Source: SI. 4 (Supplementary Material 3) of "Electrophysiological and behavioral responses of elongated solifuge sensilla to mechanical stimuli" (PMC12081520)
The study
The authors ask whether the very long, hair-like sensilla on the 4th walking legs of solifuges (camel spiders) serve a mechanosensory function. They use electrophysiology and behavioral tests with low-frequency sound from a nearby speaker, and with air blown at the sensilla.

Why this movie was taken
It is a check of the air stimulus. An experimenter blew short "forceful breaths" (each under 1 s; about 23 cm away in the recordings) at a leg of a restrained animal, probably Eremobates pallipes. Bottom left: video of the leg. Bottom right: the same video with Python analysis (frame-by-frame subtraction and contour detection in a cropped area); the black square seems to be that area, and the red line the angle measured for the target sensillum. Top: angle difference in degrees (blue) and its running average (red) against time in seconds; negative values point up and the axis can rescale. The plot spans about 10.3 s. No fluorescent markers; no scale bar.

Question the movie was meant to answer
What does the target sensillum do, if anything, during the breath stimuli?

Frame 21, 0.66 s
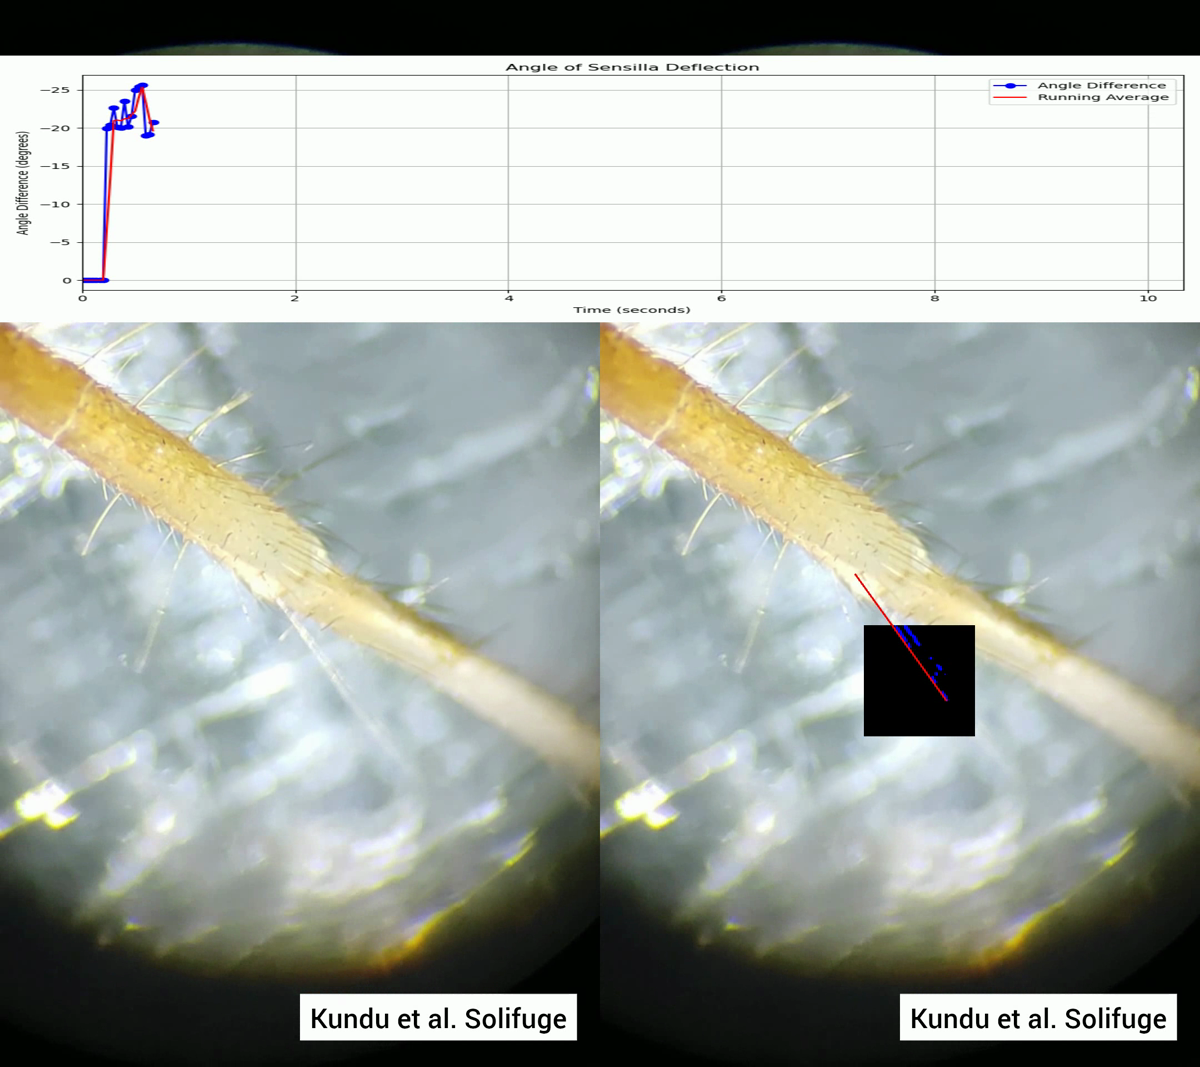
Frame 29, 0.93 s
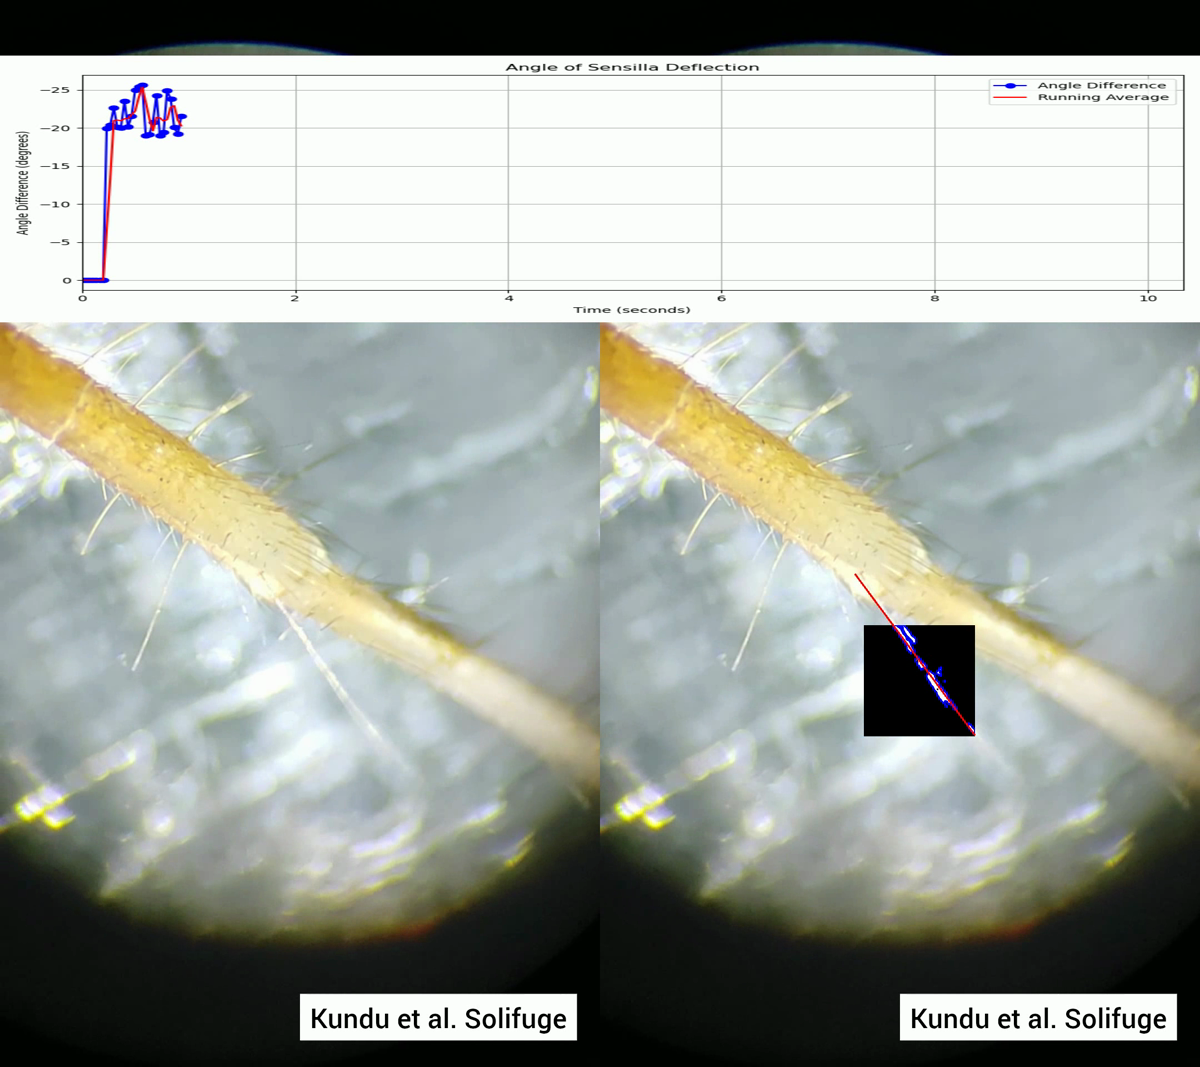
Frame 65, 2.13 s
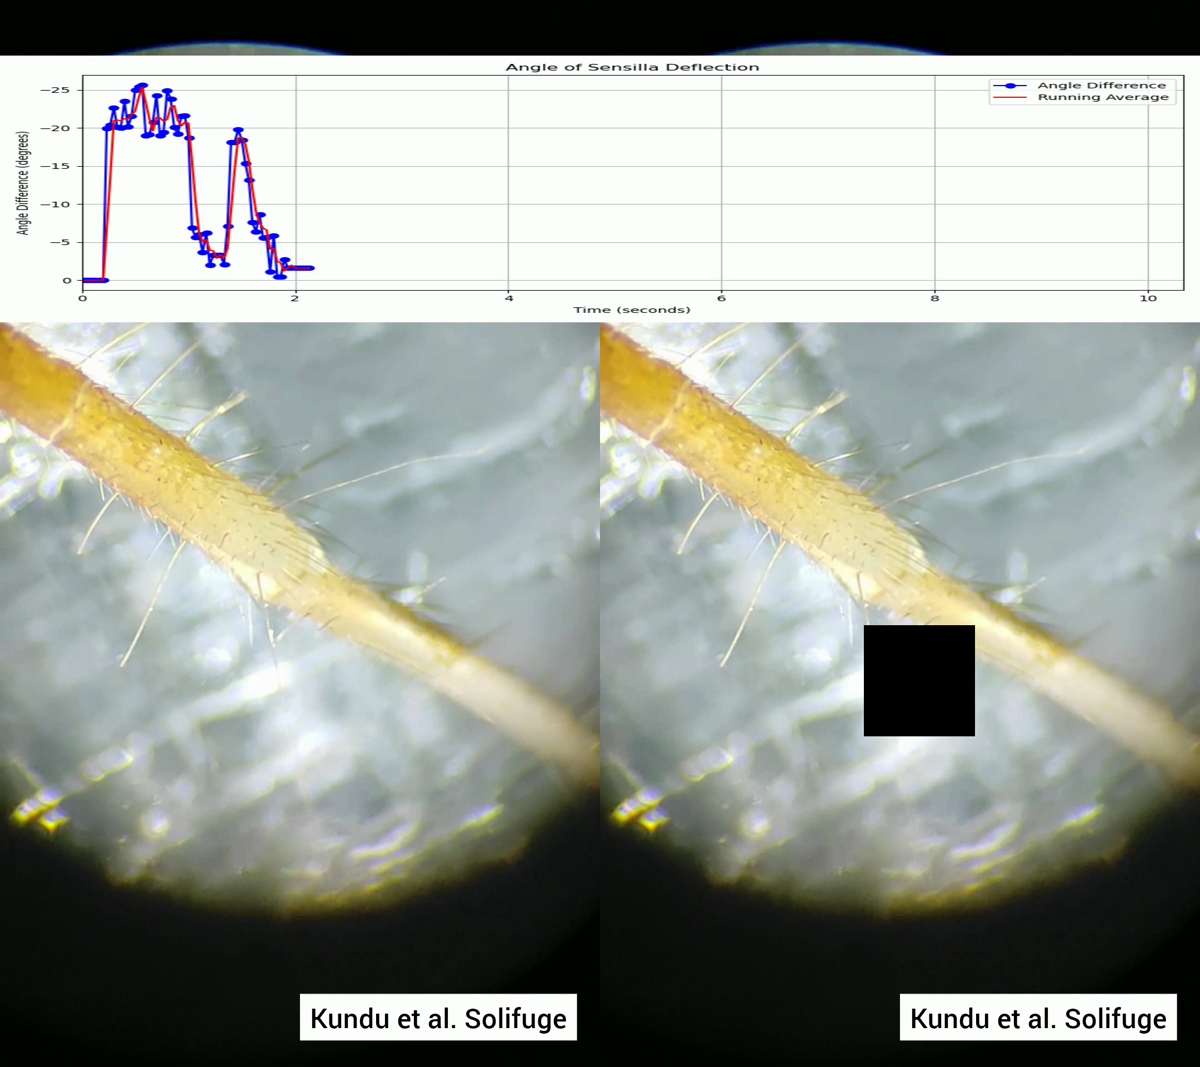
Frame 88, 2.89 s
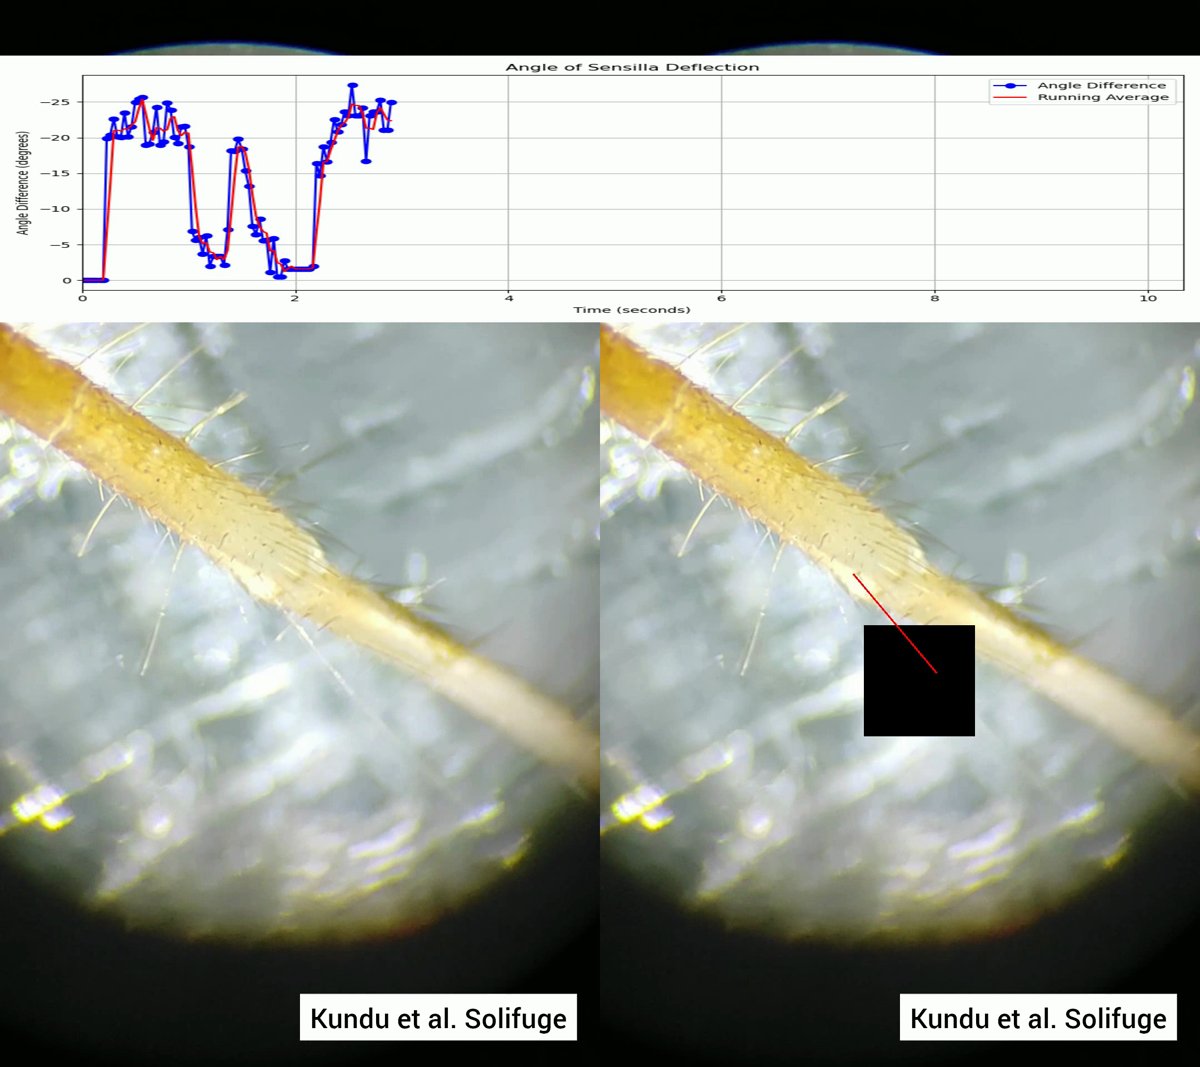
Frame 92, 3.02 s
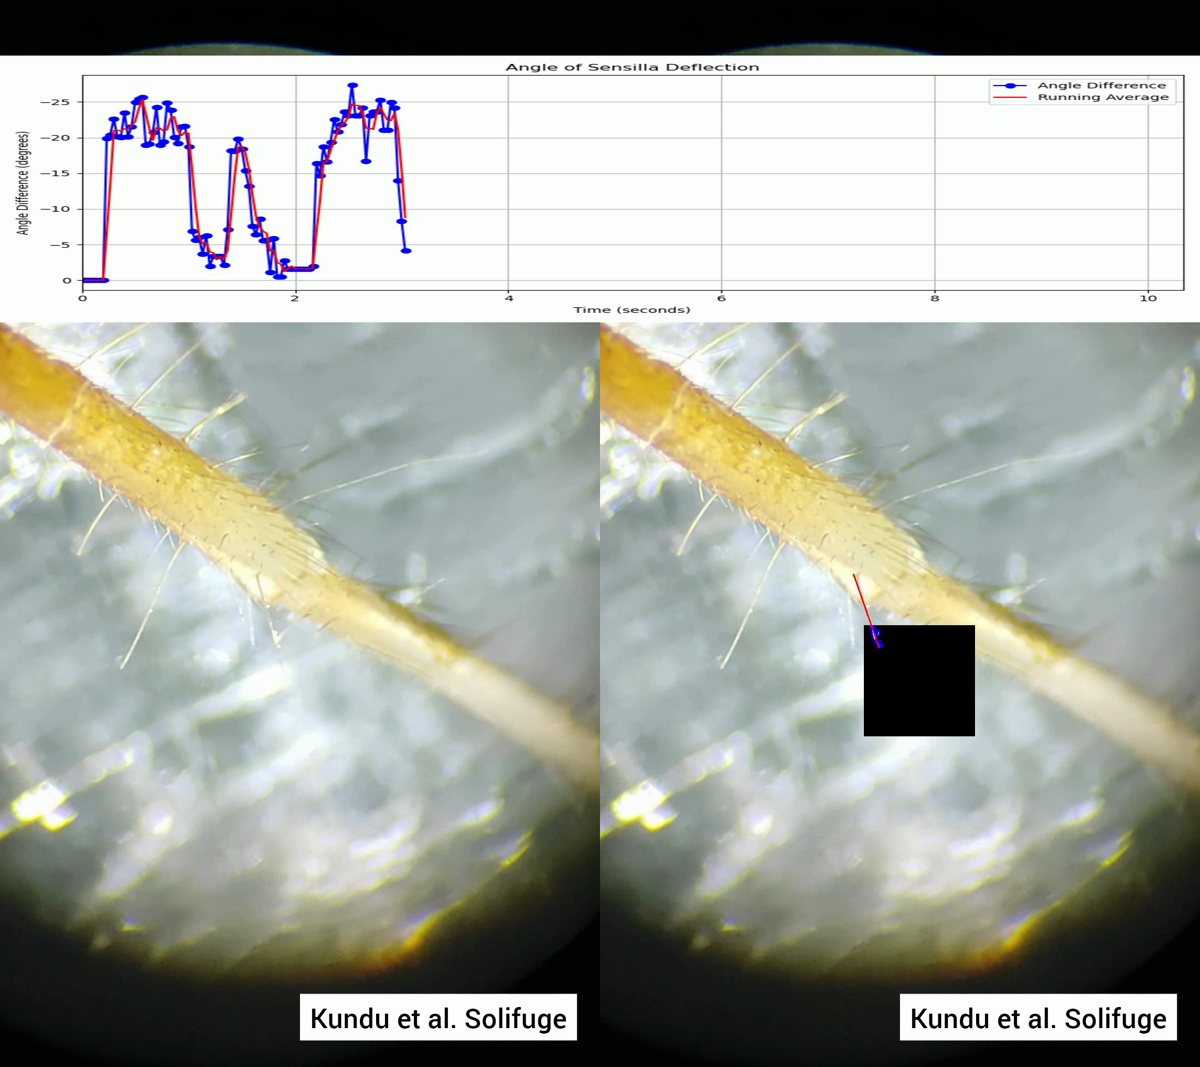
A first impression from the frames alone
Hairs on one short stretch of leg form a graded series of air responsiveness. Frames: in the same airflows the target tilts about 20-25 degrees and the thick upstream sensillum about 5-10 degrees, while the curved hair further upstream and the short setae show little or no clear change. The fine shaft is displaced even in weak air. Inference: the leg could divide airflow strength among hairs with different compliance or drag (range fractionation). Arachnid and insect hair arrays are known to contain hairs of different length and mechanical tuning; whether solifuge leg sensilla work this way is not shown here. Local airflow differences are the main alternative.

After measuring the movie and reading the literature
Neighbouring camel spider leg hairs yield very unequally
In one film of one camel spider leg, six of seven tracked hairs bent when air was blown at them, from about 30 degrees for the very long hair at the joint to about 1 degree for a curved hair further up, while a stout bristle stayed almost still.

What would prove a division of labour among these hairs was not measured: air speed at each hair, socket stiffness, or spikes from more than the target. What follows is deflection of hairs on one leg in one recording.

The authors filmed one very long hair to prove that their breaths moved it. I tracked seven hairs in the same frames, after locking the image to the leg, and an eighth by visibility. Six of the seven bend. The target swings about 30 degrees in projection, a short hair beside it 14, the thick hair upstream 5, a short seta beside that 4, a hair on the opposite side 2, and a curved hair 1; a stout bristle has a median shift of 0.2. The order target, short neighbour, thick hair, curved hair holds in all eight breaths. The first reader's ranking therefore stands, with a correction: short hairs are not the unresponsive group. The bristle is a good but imperfect control, with brief excursions of about 1.5 degrees in two breaths, so the smallest movers are the least certain.

The hairs also differ in how they scale. From breath to breath the target and its short neighbour vary only 1.3-fold, the four upstream hairs four- to eightfold. In weak air the target is already at 24 degrees while the thick hair is at 1.5.

Several results speak against reading this as tuned hair types. Response falls with distance from the joint (rho 0.86) and hardly follows visible length (rho 0.29). Close neighbours behave alike. Target and thick hair are only loosely related across breaths (rho 0.31), as a wandering jet would give. The short neighbour follows the upstream hairs more closely than the target within breaths, so clean classes are not shown. The thick hair goes on climbing after onset in five of ten onsets only. And the target points partly toward the lens at rest, so its plateau may be partly geometric. A mixture of real mechanical difference and uneven flow is likeliest; I cannot separate them.

There is no independent repeat; the companion movie is the same recording. In the sound movie one of five measured hairs, a short seta, starts to move while the elongated hair and three other short hairs do not. The authors note the contrast of smaller and elongated sensilla. They do not compare hairs in breath.

Graded air sensitivity across a hair array is well known in crickets, where length and position both matter. What is left as new is a measured ranking for one solifuge leg. A uniform, calibrated air stream filmed from two angles would decide.

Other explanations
1. Uneven or wandering airflow, with sheltering. For: the position gradient, alike neighbours, and the loose T-B relation across breaths; the authors aimed at the target. Against: E hardly moves although F, on the same side and further from the joint, moves about 2 deg; early flattening in T and G is not explained by lower flow upstream alone. About 45% as the main cause.
2. Projection geometry. T at rest is foreshortened, partly toward the lens, so projected angle is not true rotation, and a hair swinging into line with flow flattens off by geometry. About 50% likely to contribute to the plateau; does not explain why C and E hardly move.
3. Tracking, camera or leg motion artefact. Rejected as the main cause: leg-registered images, B rest noise 0.3 deg, E median 0.2 deg, two copies agree. E's brief excursions leave room for about 1 deg of error in strong gusts, so C (1.2 deg) and F (2.0) are the least certain movers.
4. Active movement by the animal. Unlikely (<3%): the leg stays put and the moving hairs swing toward the far end of the leg together.
5. True sensory range fractionation. Consistent, untested.

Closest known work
Nearest opened: PMC3221685, cricket cercal array. It states that hair length is a primary determinant of sensitivity to air currents, that neighbours affect each other's threshold, and that faster flow around the thicker cercal base makes hairs there more sensitive; it cites Shimozawa & Kanou 1984, whose titles name range fractionation (not opened). Same: hairs on one appendage differ in air sensitivity, with a position effect. Differs: insect filiform hairs with known mechanics and neurons. Left as new: only a measured ranking of hair deflections on one solifuge leg in breath.
PMC12081520 (opened): source paper; target deflection in breath, and moving small versus still long hairs in sound.
PMC3154198 (opened by keyword): whip-spider trichobothria; the passage returned held no hair comparison.
PMC4553561, PMC5489159: titles and openings only.
Two solifuge searches gave no other study of air deflection of leg hairs.

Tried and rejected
Motion artefact as main cause (E median shift 0.2 deg). Length as the sole ordering variable (rho 0.29, n=7). Two clean hair classes: dropped, because G follows B and I more closely than T within breaths. 'Switch versus gauge': dropped, because T grades in weak air and B climbs after onset in only 5 of 10. Slow return of T as proof of a viscous socket: T 59-197 ms against B 33-133 ms, but a more sensitive hair seeing the fading tail of the breath would look the same. MOESM4 as a repeat: same recording. First main-movie alignment searched wrong lags and gave r 0.53-0.67; corrected in a check. Whole-field motion map of the sound movie was only suggestive.

